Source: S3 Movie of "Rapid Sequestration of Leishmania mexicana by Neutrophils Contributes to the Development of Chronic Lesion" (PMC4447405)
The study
The authors inject the protozoan parasite Leishmania mexicana into the ear skin of mice, with or without antibody depletion of neutrophils or in mice lacking mature neutrophils, and follow immune cells, parasites and lesions.

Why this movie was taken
It is the control condition, with neutrophils present, for comparison with a neutrophil-depleted mouse. A CD11c-YFP reporter mouse, in which dendritic cells are fluorescent (shown green to yellow), was given the control antibody RR3-16, which does not deplete neutrophils. It received one million infective-stage parasites expressing DsRed (red) in the ear dermis. Neutrophils are not labelled. At 24 hours after infection the mouse was anaesthetised and its ear imaged by intravital 2-photon microscopy. Single panel; the printed clock runs from 0 to 29 min over 30 frames, so about one frame per minute. Scale bar 20 µm according to the caption.

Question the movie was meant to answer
How do dendritic cells behave in the infected ear skin, near parasites and further away, when neutrophils have not been depleted?

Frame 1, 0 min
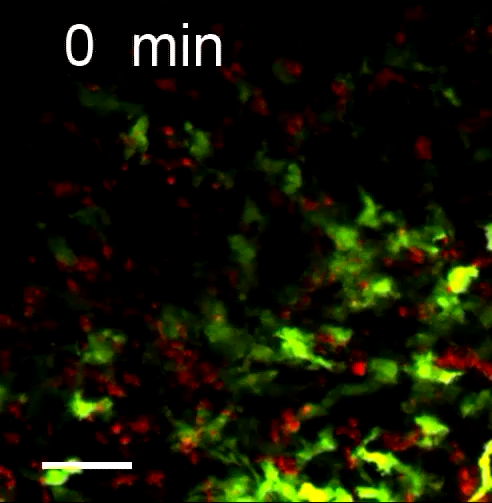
The dermis a day after infection holds two visible players: CD11c-YFP cells, mostly dendritic cells though some macrophages and monocyte-derived cells can also express CD11c, and DsRed-expressing L. mexicana. Dendritic cells normally probe skin with actin-driven processes, take up microbes, and, once activated, can travel through lymphatics to prime T cells in the draining node. Leishmania promastigotes are taken up by phagocytes, and in other Leishmania infections neutrophils often take them up first. Neutrophils are present here but unlabelled, so any influence on dendritic cells must be inferred by comparison with the depleted mouse. The test is whether dendritic cells migrate, or stay and only move their processes, and whether nearby parasites matter.

At the start, dendritic cells are crowded into one part of the dermis and sparse elsewhere, whereas parasites are spread through both. Some dendritic cells are compact; others extend branches or long processes, so they differ in shape, but one frame cannot show who is moving. Several touch or overlap parasites, which could mean uptake, contact or simply lying at different depths. Many parasites sit in clumps without YFP, probably inside unlabelled phagocytes such as neutrophils or macrophages, though free parasites are possible.

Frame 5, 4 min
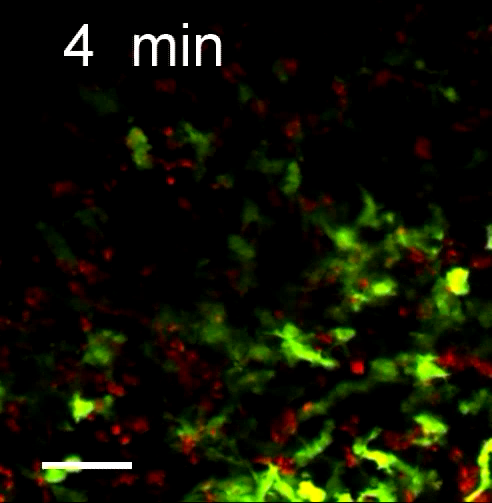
Over these four minutes the dendritic cells remodel their edges while nearly all of their bodies stay in place, which fits probing from a fixed position better than crawling. Beside the elongated parasite clump, one cell draws in the process that lay along it and becomes more star-shaped, with only a short point left. A brighter neighbour loses its corner protrusion and rounds up, while a third cell shifts more of its body into an arm and lengthens. Among the sparse cells, one briefly pushes out a side arm at 2 min, then withdraws it and is compact by 4 min. Such quick reversals probably reflect local actin assembly and contraction without a lasting front-to-rear polarity.

Parasites mostly hold their positions, as expected if they are inside phagocytes or trapped in matrix. Remodelling occurs both in the crowd and outside it, so contact with parasites does not yet explain it. No new uptake is visible, and four minutes is too short to rule out slow migration.

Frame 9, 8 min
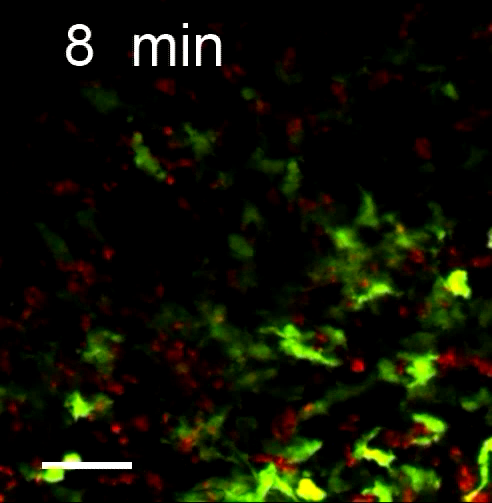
The dendritic cells keep probing from fixed positions, but several now shape themselves around parasites. The star-shaped cell beside the elongated clump sends arms away from it, toward a dimmer neighbour. By 6 min the arms frame a small DsRed spot. They then shorten, and by 8 min the cell is compact and spiky, with DsRed signal still in the gap between the two cells. Below it, another cell curves gradually into a C around DsRed material, and a small cell beside the bright elongated one bends around a parasite.

These shapes suggest actin-driven wrapping, perhaps the start of phagocytosis of parasites or parasite-laden cells, but no engulfment is completed. Overlap in depth could also mimic a cup.

Outside the crowd, one compact cell stretches steadily until its tip reaches a parasite, while its rear end stays put. Local contact may therefore guide some extensions, although a chance encounter remains possible. Most cell bodies and parasite clumps still hold their places.

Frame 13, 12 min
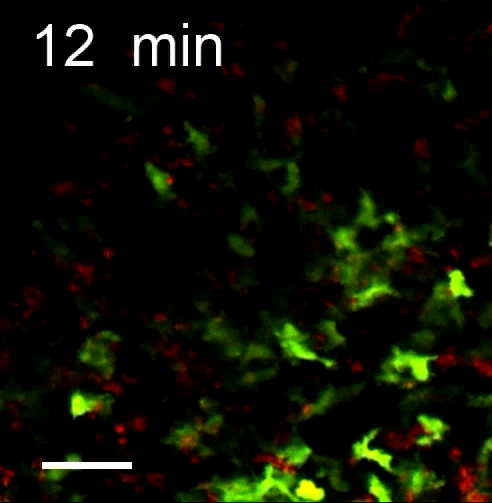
A sparse dendritic cell now completes a crawling step. Having stretched to a parasite, it draws in its long rear while its front passes alongside the parasite, so the body shortens and shifts about 6 µm in four minutes. Front extension followed by rear retraction suggests actomyosin-driven translocation, and it shows that some cells can move while most remain anchored. The parasite stays put at its flank, with no clear uptake.

In the crowd, the star-shaped cell beside the elongated clump bridges the gap to its dimmer neighbour. Their YFP first rings the DsRed material, then fills the space by 12 min, leaving a faint DsRed spot at the lower edge, about 4 µm from where it lay at 8 min. The wrapping therefore may have slipped past its target or displaced it. Partial uptake or overlap in depth could look alike.

The C-shaped cell still cups its large clump without closing, so attempted engulfment remains slow or incomplete. Several DsRed and YFP signals fade, which may be depth drift rather than parasite killing.

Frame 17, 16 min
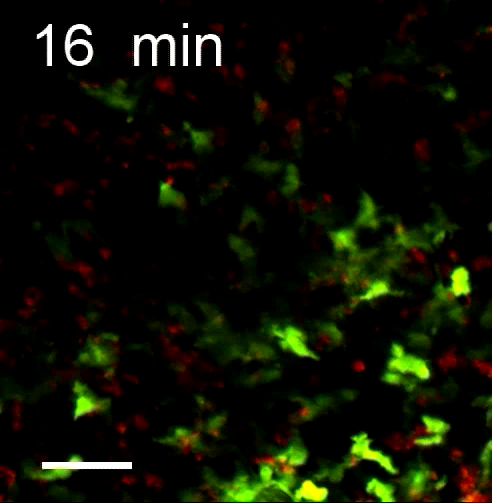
The crawling dendritic cell outside the crowd moves past its parasite. Its body advances about 4 µm, while the parasite keeps its place and passes from the cell's flank to its trailing edge. Cargo should travel with the cell, so this looks like brief contact without uptake. By 16 min its front overlaps a second, dimmer DsRed spot lying in its path, so one slow crawler can sample parasites in turn.

In the crowd, the DsRed spot that the star-shaped cell and its neighbour had ringed slips free below them and travels about 4 µm in four minutes. The wrapping therefore failed to hold it. A motile unlabelled phagocyte, perhaps a neutrophil, may be carrying it, though a moving parasite is possible.

Nearby dendritic cells mainly pull processes in while their bodies stay put, probably through actin disassembly and myosin contraction. The bright elongated cell steadily shortens its tail, a lower neighbour draws in its long upright arm, and the star-shaped cell loses its filament toward the parasite clump. The C-shaped cell's cup stays open.

Dim YFP and DsRed signals partly recover together at 16 min, which points to depth drift rather than parasite killing, although bleaching may add to the fading.

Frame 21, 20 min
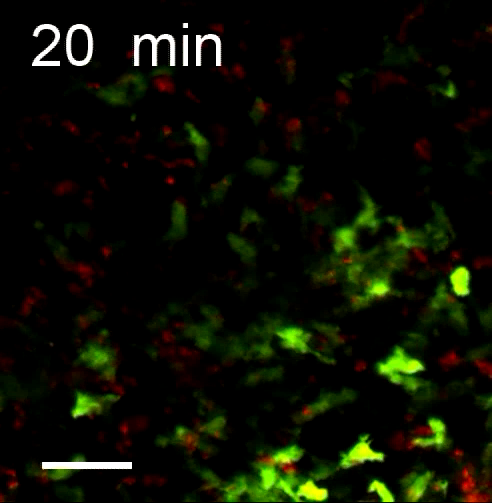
The crawling dendritic cell outside the crowd breaks contact with its first parasite, confirming a touch without visible uptake. It moves about 6 µm in four minutes and stretches along its path while sliding past the second DsRed spot, which holds its place and lies at the cell's rear by 20 min. Two parasites in succession have thus failed to stop it. Its pace, about 1.5 µm/min, fits slow actomyosin crawling; its dimming may mean it is also changing depth. Another sparse cell elongates without clearly leaving its place.

In the crowd, one dendritic cell draws in its long lower arm and spreads into a spiky triangle. Its opposite edge advances as the arm comes in and its centre shifts about 2 µm, so the reshaping now includes slow creeping. Another reverses earlier tail shortening: its body rounds while a thin process lengthens by 3 to 4 µm, probably as new probing.

The DsRed spot that escaped the gap moves about another 4 µm, still without YFP around it, so no visible dendritic cell is carrying it.

The C-shaped cell narrows its upper arm into a hook around DsRed material, deepening the cup, but its mouth remains open, so engulfment is still unproven.

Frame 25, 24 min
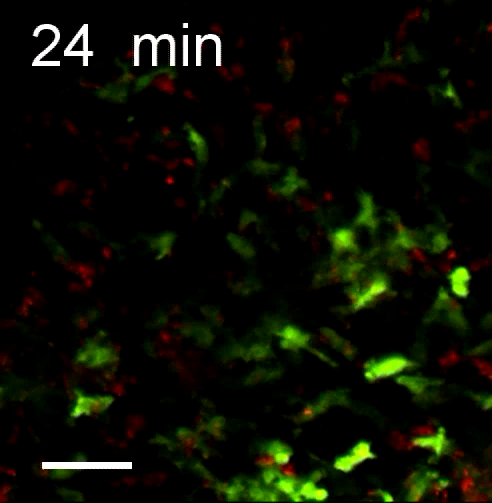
The C-shaped dendritic cell loosens its grip: between 22 and 24 min its hooked upper arm thins and shrinks to a short spike, while the lower arm keeps pointing under the DsRed clump, which stays outside. The deepening cup was therefore reversible probing or stalled wrapping, not steady progress toward engulfment.

Crowded cells are not all fixed. The bright cell with a dimmer neighbour pulls in its upper corner, becomes a smooth bar and shifts about 3 µm away from that neighbour. Its leading end closes from about 4 µm to about 1 µm from a small DsRed spot. That spot fades steadily, losing much of its signal by 21 min while the cell is still more than 3 µm away, and a faint remnant stays outside the YFP at 24 min. Depth drift or bleaching explains this better than uptake. The spiky triangular cell also withdraws its spikes, becomes a blunt bar and creeps nearly 2 µm further, probably through actomyosin contraction.

Outside the crowd, the crawling cell leaves its second DsRed spot behind, turns and covers about 6 µm, mostly by 22 min, then stalls and puts out points. A very faint DsRed signal lies against its blunt end during the pause, so local contact could contribute. This suggests alternating polarized crawling and local probing.

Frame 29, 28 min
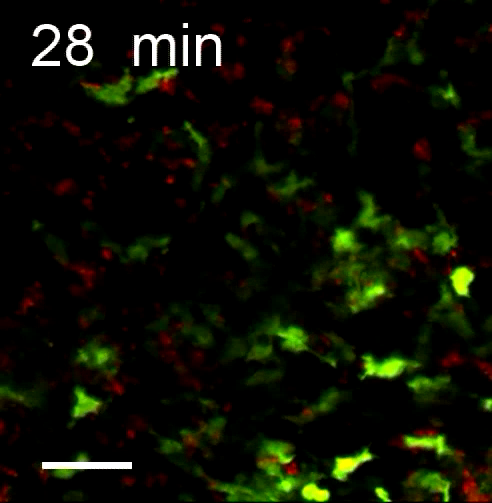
Outside the crowd, the dendritic cell that had paused sets off again. Its body shifts about 4 µm over four minutes while its former end stays behind as a drawn-out arm, as expected when actin pushes the front before myosin pulls in the rear. A faint YFP strand ahead of it runs beside a parasite, but dim YFP already lay there earlier, so it may be another cell rather than a new leading process; no uptake is visible. Another sparse cell withdraws an arm that overlapped DsRed signal and becomes a compact triangle.

In the crowd, the once C-shaped cell loses its upper spike and lengthens its lower arm by 2 to 3 µm beneath the DsRed clump, which stays outside. The cell has changed from cupping to lying along its target, further evidence against steady engulfment. The bright cell that had smoothed into a bar pinches near one end and sprouts a fork there, with little travel. At 28 min a faint DsRed spot is visible in the mouth of the fork, still outside the YFP, so the cell may be probing it but has not visibly taken it up.

Several cells brighten together only at 28 min, probably through a depth shift rather than new arrivals.

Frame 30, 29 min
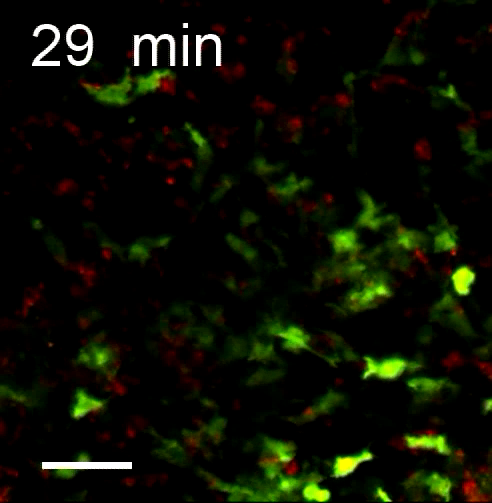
The dendritic cells change little in this last minute, and they go on probing locally rather than leaving the site. The bright forked cell sharpens its two prongs and rounds its body behind a narrow neck, probably as actin extends the prongs and myosin tightens the cortex, yet its centre barely moves. The bar-shaped cell beneath a DsRed clump shortens its far foot slightly while the clump remains outside it. Among the sparse cells, one draws out a thin process of about 2 µm, and the recent crawler gains little ground, with no visible uptake of the parasite near its faint front.

Over the whole 29 minutes, most dendritic cells reshape around stationary bodies, whether or not they touch DsRed, and only a few crawl slowly. Parasite contact is therefore neither required for probing nor reliably followed by uptake here. Whether neutrophils restrain dendritic-cell migration cannot be judged without the depleted mouse.

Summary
In this infected dermis, dendritic cells mostly work as resident sentinels. They extend and retract processes, presumably through actin assembly and myosin contraction, while many bodies hold their place. From 0 to 8 min they remodel continually, and a few curve around DsRed parasites. One C-shaped cell cups a clump from about 8 min and deepens its hook by 20 min, but loses it by 24 min and lies beneath the clump at 28 to 29 min. Two neighbours ring a small DsRed spot at 6 to 11 min, but it slips out by 12 to 13 min and travels about 8 µm by 22 min at roughly 1 µm/min, without YFP around it. An unlabelled phagocyte may carry it. No engulfment is shown.

A sparse cell behaves differently. It stretches to a parasite by 8 min, passes it by 16 min, slides past a second DsRed spot and leaves that behind by 22 min. Over 29 min it follows a path of roughly 30 µm and ends about 25 µm away, at about 1 µm/min with pauses and turns. Slower shifts also occur in the crowd: two bright cells end about 7 and 10 µm from their starting places, although contact with neighbours makes one identity uncertain. Most parasite clumps stay put, probably inside unlabelled phagocytes or held in matrix.

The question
The movie answers it partly. With neutrophils present, most dendritic cells probe locally, both near parasites and further away; several hold the same position at 0, 16 and 29 min. The clearest migration is the sparse crawler, while a few crowded cells creep. Parasite contact neither reliably stops a cell nor leads to visible uptake. In uninfected ear, dermal dendritic cells crawl at about 3.7 µm/min, and L. major injection slows cells with and without parasites alike [PMC2583051], so local inflammation may matter more than contact here too. Parasites are scattered almost everywhere, so "near" and "far" are poorly separated. Both signals also fall by over 40% before partial recoveries, through depth drift and perhaps bleaching, which hides some events. One field without labelled neutrophils cannot show that neutrophils cause this behaviour; the depleted mouse is needed.

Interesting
1. A DsRed spot escapes from between two dendritic cells and moves away while most parasites stay fixed. A neutrophil or other unlabelled phagocyte could be carrying it, or the parasite could move itself. Confidence is moderate for the movement, low for the carrier. Labelling neutrophils and monocytes in 3D would test it.

2. The crawler turns after leaving two parasites, and by 29 min a faint strand ahead of it lies beside another, though this may be a different cell. It could be searching at random or following local cues. Confidence is high for the turn, low for guidance. Tracking many cells in 3D against parasite and neutrophil positions, with chemokine-receptor blockade, would separate these.

3. One very bright crowded cell rounds up by 4 min and stays compact and nearly fixed to 29 min while its neighbours remodel. It may be a different CD11c-expressing cell type, an activated state or a stressed cell. Confidence is moderate for the behaviour, low for the cause. Macrophage markers and a death dye would help.

